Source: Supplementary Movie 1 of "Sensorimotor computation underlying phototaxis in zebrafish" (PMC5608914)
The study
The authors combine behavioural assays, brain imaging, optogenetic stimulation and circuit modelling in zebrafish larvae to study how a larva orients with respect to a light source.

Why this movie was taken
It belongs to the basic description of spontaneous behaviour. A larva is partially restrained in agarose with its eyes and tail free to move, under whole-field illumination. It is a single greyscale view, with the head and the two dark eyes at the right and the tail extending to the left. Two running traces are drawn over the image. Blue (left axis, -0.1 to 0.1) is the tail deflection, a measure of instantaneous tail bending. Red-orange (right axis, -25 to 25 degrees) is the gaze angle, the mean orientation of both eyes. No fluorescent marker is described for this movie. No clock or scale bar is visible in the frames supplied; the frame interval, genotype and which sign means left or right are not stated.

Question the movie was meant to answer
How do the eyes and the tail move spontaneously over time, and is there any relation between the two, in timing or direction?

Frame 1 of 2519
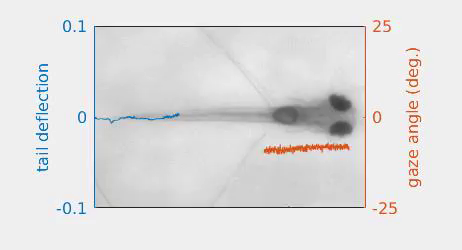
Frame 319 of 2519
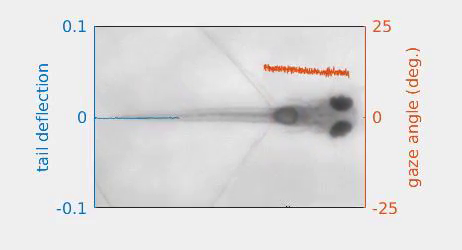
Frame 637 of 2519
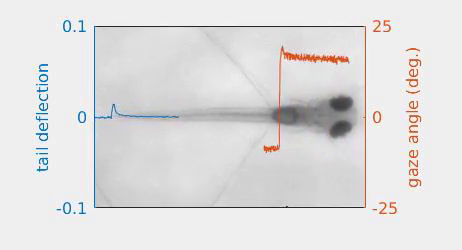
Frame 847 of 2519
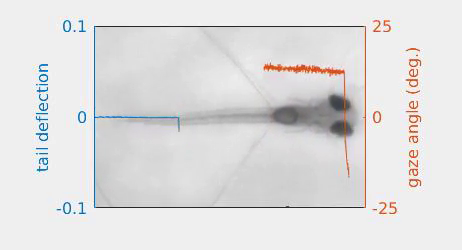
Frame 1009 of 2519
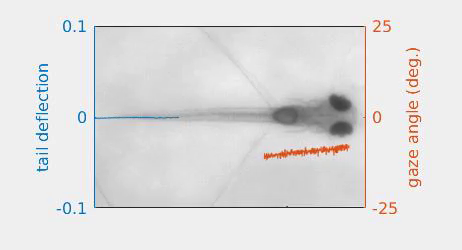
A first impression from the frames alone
Near-clockwork gaze alternation is broken for about 670 frames once vigorous tail movements begin. Reading saccade positions back from the scrolling trace puts full reversals near frames 26, 322, 555, 842, 1100 and 1394. Positive holds therefore last about 296, 287 and 293 frames, and complete negative holds about 233 and 258. The vigorous tail bends then start (1411, 1441-1447, 1579). The next full reversal comes only near 2068, about 675 frames after the last one, and the following positive hold is longer (about 353). The background does not mention that the alternation is this regular, or that it stalls after the tail burst. Established knowledge: in other work a hindbrain left-right oscillator is linked to gaze and turning. Inference: strong swim or turn drive, or the arousal state behind it, may reset or suspend this oscillator, so the coupling may run from swim system to gaze rhythm as well as the reverse. One episode in one larva cannot exclude coincidence or a spontaneous pause.

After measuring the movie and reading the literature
Resting fish's regular eye flicks skip a beat
One zebrafish larva that flicked its eyes left and right at steady intervals once rested them near centre for a long spell after strong tail bends; similar lapses are plotted in its own paper, and this single episode cannot show that the tail bends caused it.

The test that would decide the claim, saccade intervals after many vigorous bouts against matched intervals without them, could not be run. There is one larva, one episode and three tail bends at the axis limit, and the other movies do not offer it (a check for Movie 2; captions for the others). What follows is seen; cause is untested.

This larva sweeps both eyes left and right in alternation. I recovered gaze and tail from the scrolling traces, and eye segmentation reproduced all eight full-amplitude saccades. The first five holds last 301, 230, 289, 258 and 291 frames. After 1390 the next full-amplitude saccade comes at 2065, 675 frames later. The reported gap is real.

Calling it a stall is less accurate. Gaze shifts partly towards centre near 1440, then crosses from right to left at 1571, settling near +2 degrees and drifting to zero. Leftward onsets are 531, 547, 472 and 494 frames apart; rightward onsets 519, 549 and 1028. One rightward saccade is missing. Whether a clock kept running is only suggestive (P about 0.055, post hoc).

Did vigorous swimming cause it? The quiet hold follows the third strong bend. After the first two, the next reversal came early (181 frames). In the paper's Fig. 1e, three of three large leftward beats are followed by ordinary reversals, read by eye. These are few examples and exclude only a strong, consistent effect. Gaze moved slightly before the tail at three of three strong bends, within a two-frame alignment uncertainty.

Ordinary irregularity is the likeliest account. The paper reports 12.2 +/- 3.5 s intervals, its authors call the rhythm only weakly periodic, and Supplementary Fig. 2i shows about four near-centre holds in its one uniform-illumination trace. Ramirez and Aksay found fixations of 2-50 s, with 22.9% of successive saccades repeating direction.

Several results count against it. This larva's earlier holds were tight. The three short example traces show no such hold. The 2i holds look somewhat shorter, and that assay freed only the eyes, so it says nothing about tail vigour. The hold after recovery drifted faster than earlier ones, and a half-pixel head shift was measured at 1450-1560. A shared state change therefore remains open, at about 20%.

I conclude that the gap is real in this larva, is partly mislabelled, is of a kind already plotted in the source paper, and that feedback from swimming to the gaze rhythm is not supported, though not excluded.

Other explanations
1. Strong swim drive resets or suspends the oscillator (first reader), about 10%. For: the quiet hold follows the third axis-limit bend. Against: after the first two bends the next reversal came early, not late (1390-1571 = 181 frames against 230 and 258 for earlier right holds); leftward onsets kept 472 and 494 frames. In Fig. 1e, 3 of 3 large leftward beats are followed by a normal reversal in about 6-9 s, and 1 of 1 in Supplementary Fig. 1d in about 6 s, read by eye; the two panels may overlap. Gaze moves about 4 frames before the tail at 3 of 3 axis-limit bends (alignment uncertain by about 2 frames), but that does not exclude a later effect. At 1 of 3 (1440) gaze shifts opposite to the tail bend.
2. Shared state change (arousal or struggle), about 20%. For: lower saccade amplitude, vigorous bends and altered drift coincide. Against: no independent state marker; untested.
3. Hunting-like convergence, about 2%. Vergence in the hold is 27-36 deg, 19-32 earlier; one 51 deg value at 1586-1600 is where the orange trace crosses the upper eye, probably a segmentation error.
4. Tracking error, head shift or splice, about 3%. Eye pixels agree with the trace and no sampled frames repeat, but a 0.5 px shift was measured at 1450-1560.

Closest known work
Nearest: PMC5608914 (source, opened): plots near-centre holds and skewed intervals; no relation to tail vigour in the parts read.
PMC8260785 Ramirez and Aksay 2021 (opened, passages): spontaneous saccades in agar-mounted larvae; fixations 2-50 s, 22.9% same-direction successive saccades. Same: variable timing and deviation from alternation. Differs: darkness; no swim analysis in the passages read.
PMC7618497 (opened, passages): saccade types and their coincidence with swims. Differs: no post-swim rhythm pause in passages read.
PMC12803470 (opened, passages): ARTR left, right and balanced low-activity states, a possible neural counterpart of the hold (inference).
PMC5050213, PMC4841782, PMC10171858: abstracts only.
Left as new: only the untested link between vigorous bouts and the later missing saccade, seen once.

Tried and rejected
Tracking artefact (eye segmentation agrees for 8 of 8 full saccades); lasting illumination change (none in the spot check); hunting convergence. Head displacement is unlikely but not fully excluded (0.5 px at 1450-1560). First stitching at 0.79 px/frame failed and was replaced by the measured 0.853. Clock-keeps-running reading: suggestive only. One search for bouts resetting or delaying saccades listed no such paper; not proof that none exists.

